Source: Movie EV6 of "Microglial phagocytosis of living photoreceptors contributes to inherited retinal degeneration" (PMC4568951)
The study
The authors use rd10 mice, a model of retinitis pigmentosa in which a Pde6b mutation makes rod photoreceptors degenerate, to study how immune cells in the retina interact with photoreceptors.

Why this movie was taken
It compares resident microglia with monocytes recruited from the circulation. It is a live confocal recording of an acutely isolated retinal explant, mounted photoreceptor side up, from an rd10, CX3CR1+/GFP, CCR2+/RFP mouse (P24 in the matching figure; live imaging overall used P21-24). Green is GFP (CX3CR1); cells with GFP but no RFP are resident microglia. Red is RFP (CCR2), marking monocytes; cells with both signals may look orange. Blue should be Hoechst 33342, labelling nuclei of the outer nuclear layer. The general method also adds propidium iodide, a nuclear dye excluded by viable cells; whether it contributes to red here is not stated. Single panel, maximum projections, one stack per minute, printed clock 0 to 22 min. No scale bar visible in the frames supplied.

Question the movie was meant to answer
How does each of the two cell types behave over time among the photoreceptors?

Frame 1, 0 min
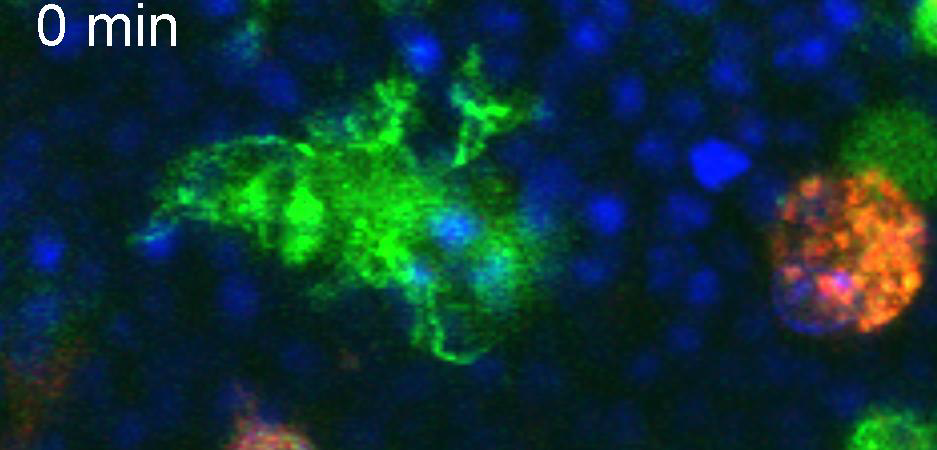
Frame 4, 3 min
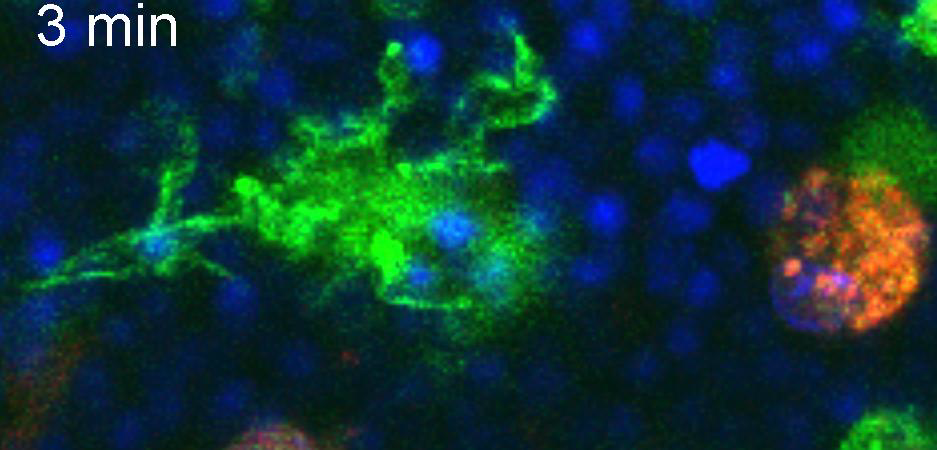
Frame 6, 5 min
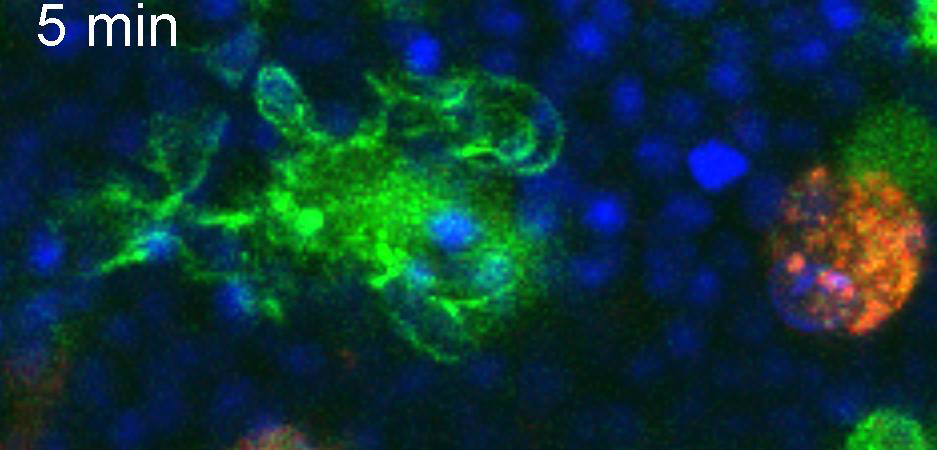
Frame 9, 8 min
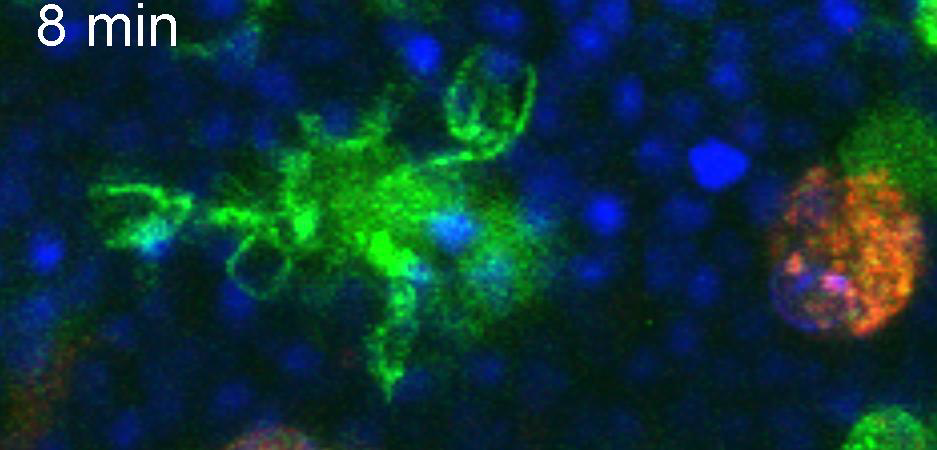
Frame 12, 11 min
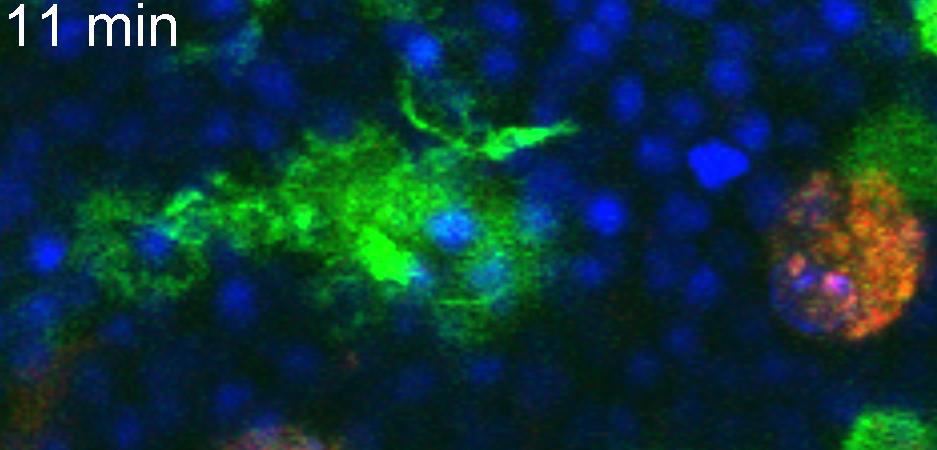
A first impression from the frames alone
GFP-rich masses form where arms retract, and some disperse before new arms appear, suggesting a shared pool of cytoplasm. Seen: bright masses at the root of the arm away from the monocyte at 0 min thin out as that arm extends over the next minutes. The lower-flank process is lost at 9-10 min, and a dense mass swells at its base at 9-13 min, then disperses from 14 min. New lower-flank processes appear at 18-22 min. The arm away from the monocyte collapses at 15-16 min and packs into a compact, spiky knot that lasts to 22 min. The two flanks are thus partly out of phase. Inference: cytoplasm, membrane or actin may be limiting, so one side's withdrawal supplies another, and a knot may be a loaded store rather than an inactive stump. The notes treat each mass locally and do not link them into a cycle. Timing in one cell could be coincidence.

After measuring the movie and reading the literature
Some retracting microglial arms pack into bright clumps
In one scavenging immune cell of a degenerating mouse retina, two retracting arms left bright clumps beside the cell body while other retractions left none, and the recording cannot show that one side's material supplies the other.

What this movie cannot decide comes first. It is a clipped maximum projection of one cell, without membrane or actin labels, so whether one arm's material feeds another is untested.

A microglial cell clearing photoreceptors throws out thin arms and cups, touches nearby nuclei and pulls back. The first reader saw bright green masses where arms withdraw and suggested a limited shared store.

The described sequence is there. The left arm's bright root thins as the arm grows from 0 to 13 minutes. The lower process disappears at 9-10 minutes while a mass at its base brightens, then spreads before new lower arms appear at 18-22 minutes. The left arm collapses at 15-16 minutes into a compact, spiky knot that lasts to the end. Drift, background and a neighbouring green cell are steady, and the knot holds no nucleus.

It is not a rule. Across four flanks I counted nine arm losses, two of them parts of one collapse. The base gained at least half of the arm's loss at its peak in six of nine, but in only four of nine at the end of the event. Chance would give 3.0 and 1.4 (p about 0.04 each). Three losses left nothing clear, including two of about 42 and 41 units. Frame-to-frame coupling is weak. I therefore claim local packing only for the two large masses, at about 60%; that thin sheets fold into a thick lump is inferred.

Left and lower flanks alternate (r = -0.64), and this survives moving the regions and stronger clipping (35-37 of 40 placements). The same test over all four flanks fails as clipping increases, to 0 of 40, and arms alone do not compensate significantly (p = 0.10). From 17 to 22 minutes the left loses 88 units while lower and upper-left gain 61, but that is one episode in one cell. A steady total is also expected from constant GFP.

Of five other movies, one shows a mass forming and dispersing, in a cell leaving the field; another shows a lobe that never disperses.

The paper prints the knot in Fig EV3C without comment and describes 10-15 minute probing cycles. The nearest known work reports club-like microglial endings that form and dissolve; membrane redistribution from retracting to extending sides has been proposed, and other limits on competing branches or fronts are known. What remains new is small: basal clumps after withdrawal in one retinal cell. Unsaturated stacks, membrane and actin markers, and many cells are needed.

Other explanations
1. Shared limiting pool (first reader). For: left v lower r=-0.64, p<0.05 in 35-37 of 40 jittered sets; left -88 with lower and upper-left +61 at 17-22 min; total CV 4.3%; lower mass disperses before new arms. Against: 1 cell, one or two cycles, lower v left picked by the first reader from this movie; four-flank result vanishes with clipping (0 of 40 at clip 100); arms-only p=0.10; steady total also expected for constant cytosolic GFP; lower root stays flat (-0.4) for 17-22 min. As transfer that limits extension: about 10-12%.
2. Depth stacking or focus as main cause: pure stacking would not brighten a maximum projection and neighbours are steady, but movement into a better-sampled or shallower plane cannot be excluded. About 15%.
3. Timing set by independent local probing of photoreceptors (10-15 min cycles in the source), phases coincidental. About 50% for the timing; compatible with packing.
4. Engulfed photoreceptor as knot: no Hoechst nucleus. Under 5%.
5. Light or explant damage to one arm: other arms remain active to 22 min. About 5%.

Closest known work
Nearest: PMC7250868 (passages opened): CX3CR1-GFP microglia in spinal cord slices; club-like endings form and dissolve, origin unknown; control cells match elongation and retraction (surface about 5%), activated ones vary about 15% as cups appear. Left as new here: clumps at arm bases after withdrawal, in one retinal cell, with two flanks out of phase.
PMC13296839 (passages opened): microglia extend toward ATP or amyloid while opposite processes retract; membrane redistribution proposed. Differs: external stimulus, no knot or store.
PMC9674339 (passages opened): zebrafish microglia engulf with one branch at a time, limited by the centrosome. Differs: the limiting factor.
PMC10150694 (passages opened): neutrophil fronts compete mechanically, retracting edges commit to retraction. Differs: cell type and forced channels.
PMC4900667 (abstract only): membrane tension limits secondary fronts in neutrophils.
PMC4568951 (source, opened): same cell; probing cycles reported, knot printed without comment.

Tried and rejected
Drift, duplicates, bleaching, field-wide focus: do not explain the masses. Engulfed nucleus in knot: none. Detrending: r falls to -0.62, -0.56, -0.57 with 2-4 of 22 shifts as extreme, so individual pairs are not convincing. Silhouette v bright area r=-0.23. Arms-only compensation ratio 0.42, p=0.10. Local arm/root variance tests p=0.14 (left) and 0.07 (lower). Direct transfer of lower mass into the knot (r=-0.77): not needed, because the left arm's loss matches the left root's gain. Fixed knot circle: near-balance appears only in the wider root region. 'Every retraction leaves a mass': rejected, 3 of 9 clear failures. Four-flank alternation: rejected as not robust to clipping. Lagged correlations: no direction can be read from 23 autocorrelated points.

